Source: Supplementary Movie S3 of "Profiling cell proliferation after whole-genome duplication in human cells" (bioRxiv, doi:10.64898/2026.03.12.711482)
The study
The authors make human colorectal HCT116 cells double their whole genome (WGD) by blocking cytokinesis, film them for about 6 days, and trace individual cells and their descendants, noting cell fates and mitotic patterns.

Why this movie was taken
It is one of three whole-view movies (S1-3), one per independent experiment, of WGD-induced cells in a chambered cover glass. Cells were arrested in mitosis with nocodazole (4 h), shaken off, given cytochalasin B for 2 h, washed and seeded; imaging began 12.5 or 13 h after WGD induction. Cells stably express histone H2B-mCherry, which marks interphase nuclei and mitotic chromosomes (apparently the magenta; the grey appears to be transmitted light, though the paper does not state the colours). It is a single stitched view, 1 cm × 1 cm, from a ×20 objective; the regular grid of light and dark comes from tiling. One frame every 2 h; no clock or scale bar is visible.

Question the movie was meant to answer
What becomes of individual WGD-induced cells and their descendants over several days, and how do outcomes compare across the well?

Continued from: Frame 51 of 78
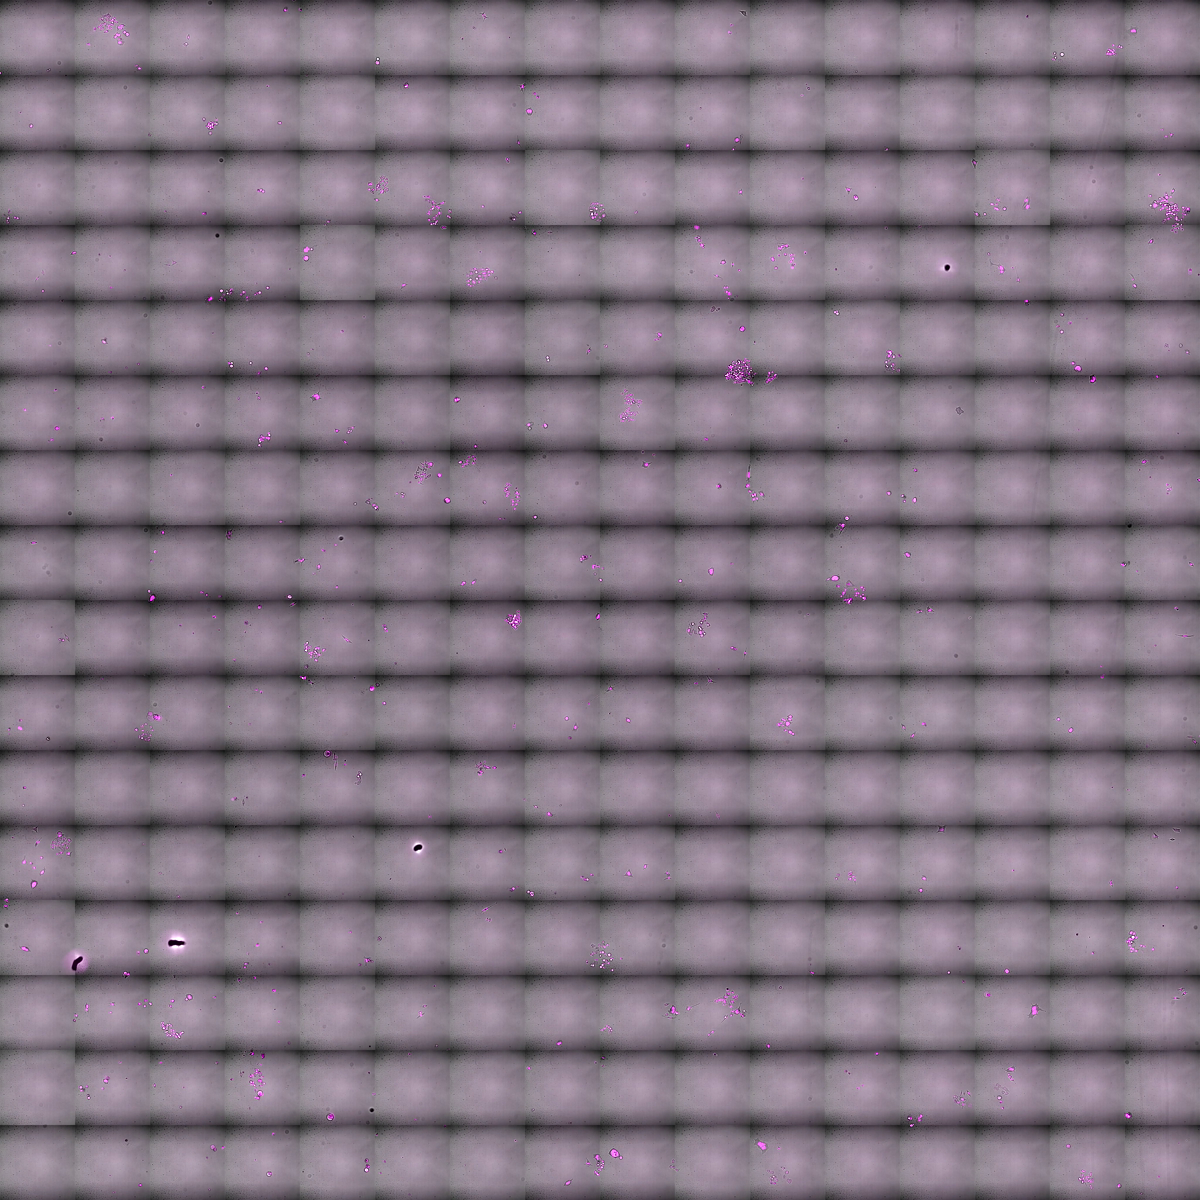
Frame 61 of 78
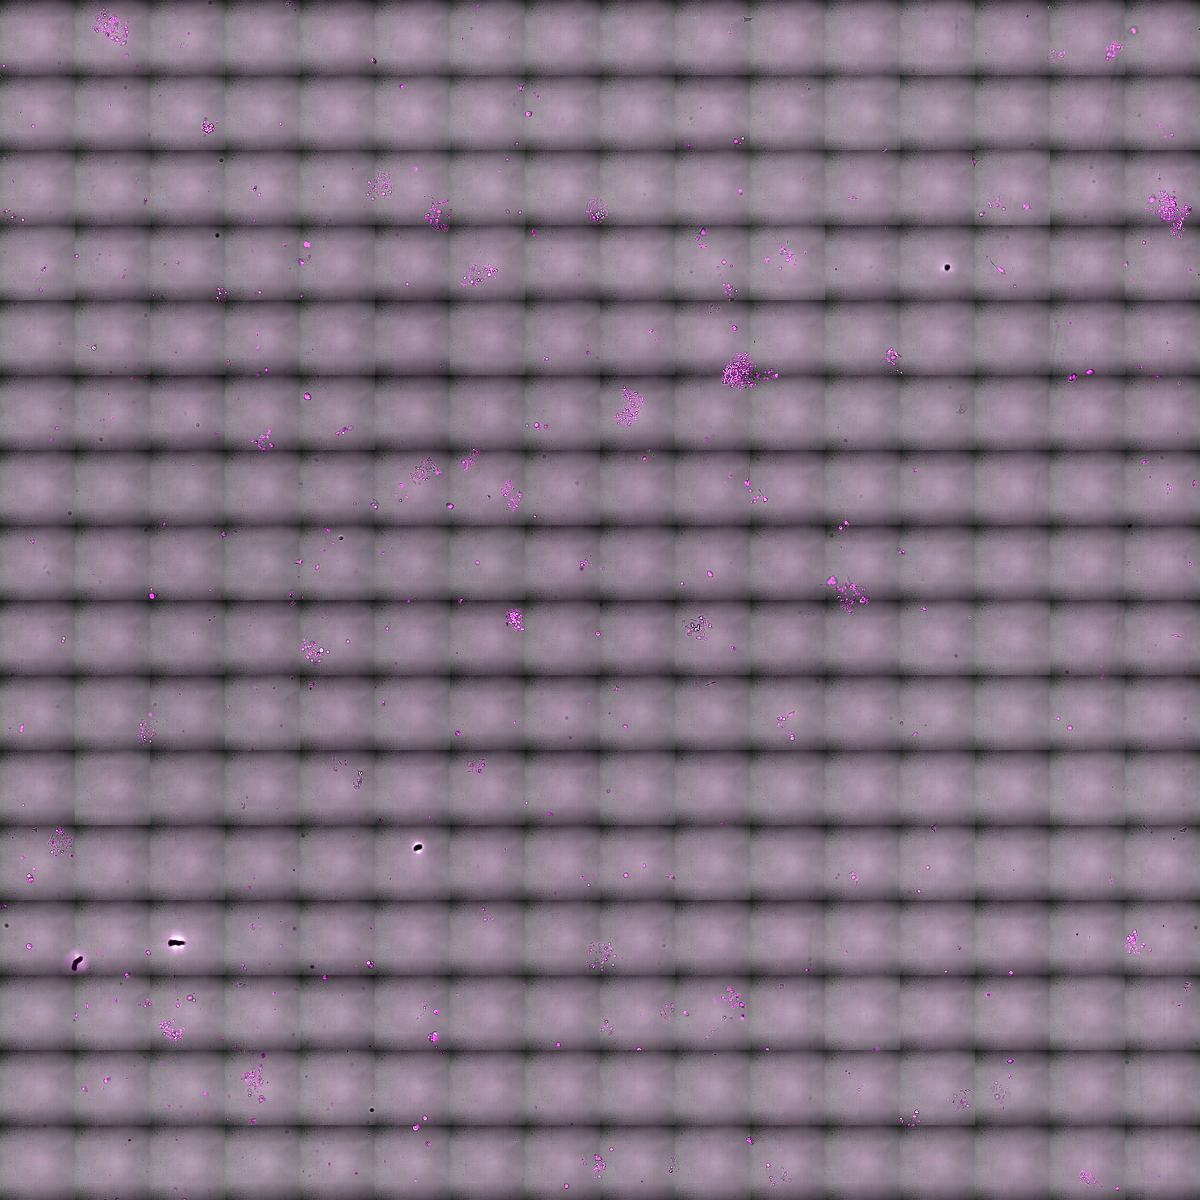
The well is increasingly dominated by a minority of productive families, about 133 h after induction, while many weaker lineages stall or lose cells. Sites with ten or more resolved H2B-mCherry spots rise from about 15 to 24 and now hold about half of all spots. The colonies just right of centre in the upper half, at the upper left edge and the two largest established ones all become fuller. Their growth is gradual and stays local, consistent with repeated, out-of-step division by descendants whose chromosome sets support proliferation.

Several of the large, bright non-dividing cells die in this interval. In the lower right, one spread cell with long processes and a two-lobed nucleus retracts, rounds, breaks into bright fragments and disappears within about 6 h. Near the bottom edge, another large rounded cell fragments and is gone within about 6 h. These sequences look apoptotic, though no death marker was imaged. Death is not universal: a large cell beside a colony right of centre persists, now angular with a lobed nucleus, so it is spread and attached rather than rounded in mitosis.

A once-compact group in the lower half, right of centre, separates into about three clumps but keeps much of its signal, so dispersal explains its looser look better than loss. The right-hand pair still comprises two cells after about 120 h, making prolonged arrest more likely than slow cycling.

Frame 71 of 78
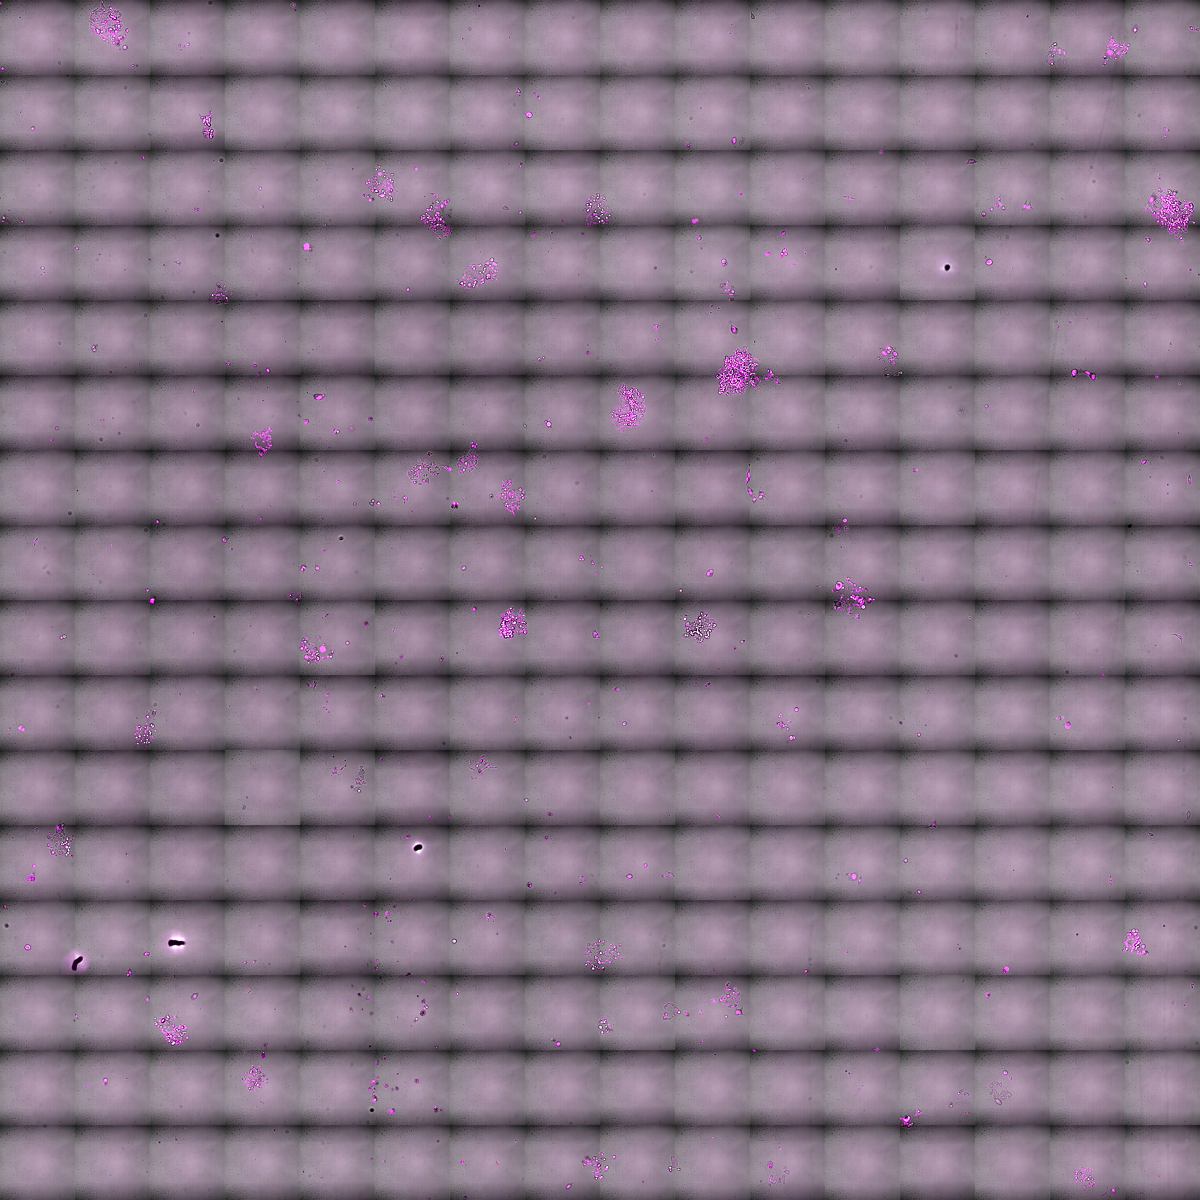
The productive families keep growing while non-dividing cells persist or disappear, about 153 h after induction. H2B-mCherry shows broader, fuller colonies at the upper left and upper right, and in the largest colony right of centre in the upper half. The tight group just left of centre also enlarges step by step, from roughly 12 to 26 resolved spots, best explained by continued out-of-step division and daughters staying attached. Growing in size does not show that these families have remained tetraploid.

Other families falter. The open group in the upper half, right of centre, draws together into a small clump with a few outlying cells and makes no net gain. A trio of bright cells nearby breaks up: one moves away and another disappears. The large angular cell beside the mid-height colony right of centre rounds up and comes to lie against the colony's edge. Rounding could precede mitosis or death, but no division is seen. The right-hand pair is still two cells after about 140 h; they touched for several hours and then separated again, so they are alive and motile although they do not multiply.

Scattered spots newly visible in the lower left have no obvious parent colony nearby. Few hold their place from one 2 h frame to the next, whereas attached cells elsewhere usually do, so they are drifting, detached cells or debris rather than births.

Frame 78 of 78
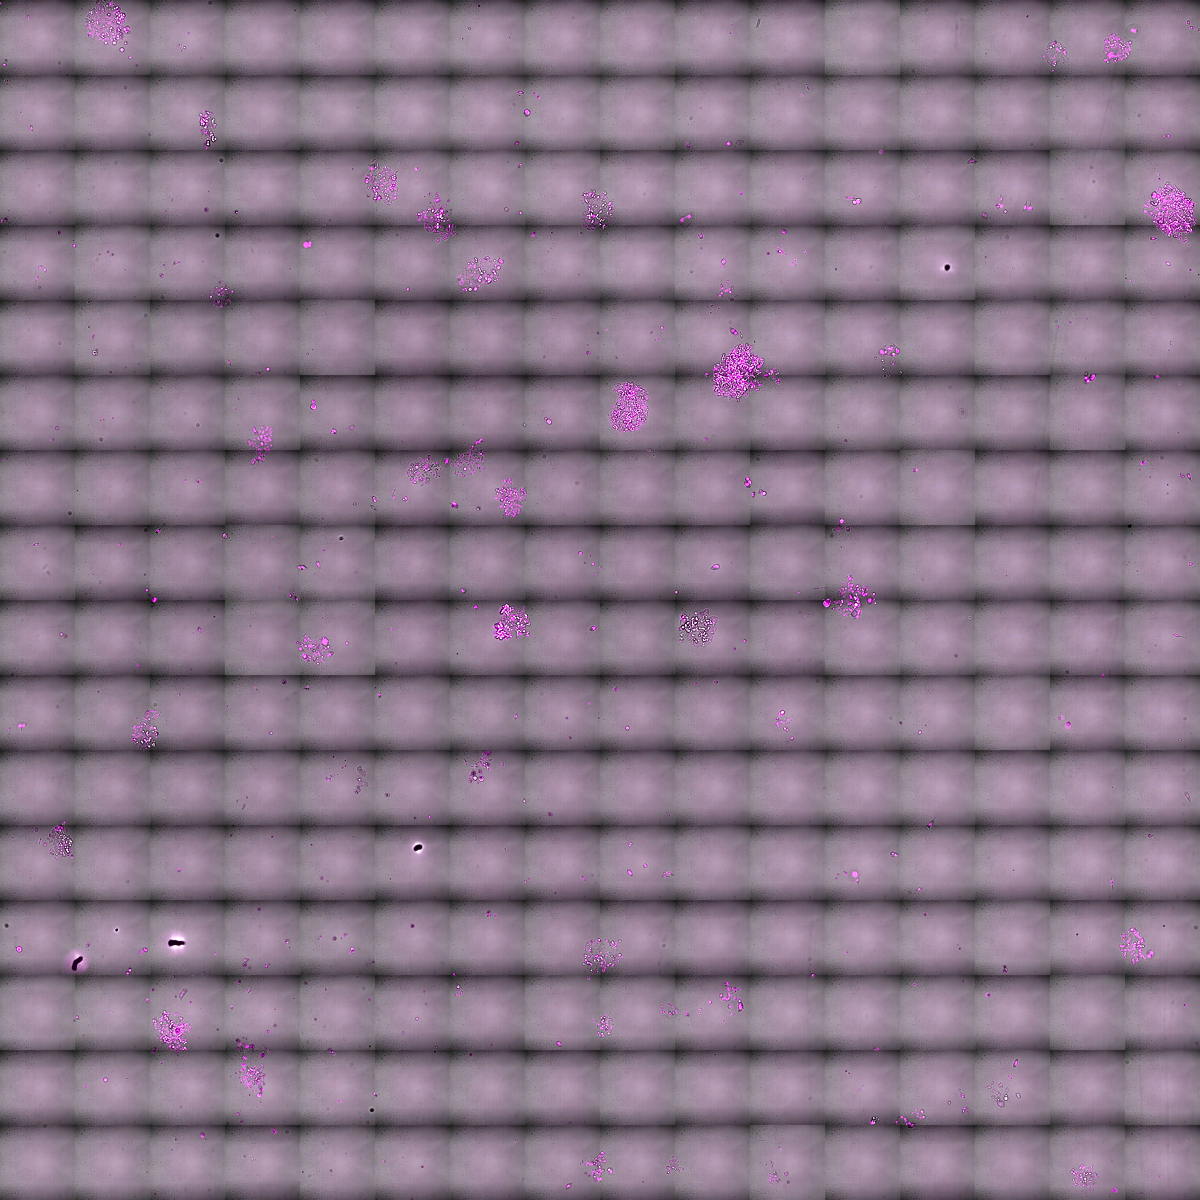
By the last frame, about 167 h after induction, a few productive families hold most of the cells, while many founders have left small groups, single cells or no visible descendants. About 30 colonies with ten or more resolved H2B-mCherry spots hold roughly three quarters of all spots; about 300 were scattered across the well at the start. The colony just right of centre in the upper half fills its former crescent-shaped gap, and the upper-left and largest colonies also become fuller. Continued division, with daughters packing into nearby space, best explains this.

The long-lived right-hand pair has drawn together into one compact group, but both large cells are still there, touching, and their combined H2B signal shows no lasting drop. These two cells have therefore neither multiplied nor been lost over the whole 154 h, which is what lasting arrest predicts. A row of about six large cells right of centre, above mid-height, likewise pulls together without an obvious loss; thin processes had linked some of them, so crawling or contraction explains its shorter look. The open group in the upper half, right of centre, does shrink further to a few spots, probably through death.

Most of the scattered lower-left spots clear within hours, supporting drifting cells or debris. Survival is therefore highly unequal, but ploidy and the chromosome content behind each fate remain unresolved here.

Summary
HCT116 cells that leave mitosis without splitting keep a doubled genome and extra centrosomes. In other work, most such HCT116 cells entered mitosis and about 29% divided multipolarly (PMC3208627), and p53 can arrest or kill cells that missegregate chromosomes. Lineage size therefore reflects the balance of division, arrest and death. At about 13 h after induction, H2B-mCherry marked about 300 sparse spots, nearly all single or paired. By 33 h spots had risen about 1.4-fold, and one founder had split into three at once. By 53 h a few local clusters stood out, and they grew gradually, as expected if divisions were no longer synchronous. At 93 h expanding families coexisted with about twenty isolated cells with very large, often two-lobed nuclei. Over the next 40 h many of these left their places, and several condensed, fragmented and disappeared, which suggests apoptosis. By 167 h about 30 colonies held roughly three quarters of the spots. Early differences in the chromosomes daughters inherited probably contributed, but were not seen.

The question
The movie answers partly. Outcomes were highly unequal: some sites became large colonies, others stayed small, thinned, or lost all visible cells. Frame 1 shows the sparse start, frames 21 and 41 the divergence, and frames 61 and 78 the dominance of a few families. Counted the same way, the two sister experiments also ended with few colonies holding a large share (about 60% and 49%). One pair stayed as two cells for the whole 154 h, the clearest case of arrest. Some single events can be followed at 2 h spacing (a probable three-way division, several deaths), but full pedigrees inside colonies cannot. Clonality is also limited: the two largest colonies arose where several spots already lay together in the first frame, whereas the third began from one. Ploidy was not measured, so cells that escaped doubling could have founded some colonies.

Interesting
1. A founder that apparently divided three ways at about 19 h left only a small, loose group of under ten spots by 167 h, while other single spots gave dozens. That fits uneven chromosome inheritance limiting a family, but it is one case. Low confidence; test by scoring pole number at the first mitosis against family size.

2. An established family can fail late. The open group in the upper half, right of centre, had about 13 resolved spots at 93 h, about 9 at 133 h, and was reduced to a few spots and a small clump by 167 h, while a nearby group expanded. Accumulating chromosome errors could explain this, although dispersal could too. Moderate confidence; test with higher-magnification tracking and a caspase reporter.

3. Isolated, very large bright cells were absent at first, numbered about twenty at 73 to 93 h and fell to about half that by the end. Their spread shape and lobed nuclei suggest growth without division, and their end, where seen, was sudden: rounding, fragmentation and loss within about 6 h. They may have replicated DNA without dividing. Moderate confidence for growth and death, low for extra replication; FUCCI imaging, DNA content and p21 staining would test this.

4. Colonies differ in packing: some are dense, while the lower-centre colony keeps cell-free gaps at 167 h. Inherited karyotype differences might alter adhesion or motility, though local loss or surface effects are possible. Low confidence; pick colonies, sequence single cells, stain E-cadherin and replate to see whether the packing persists.

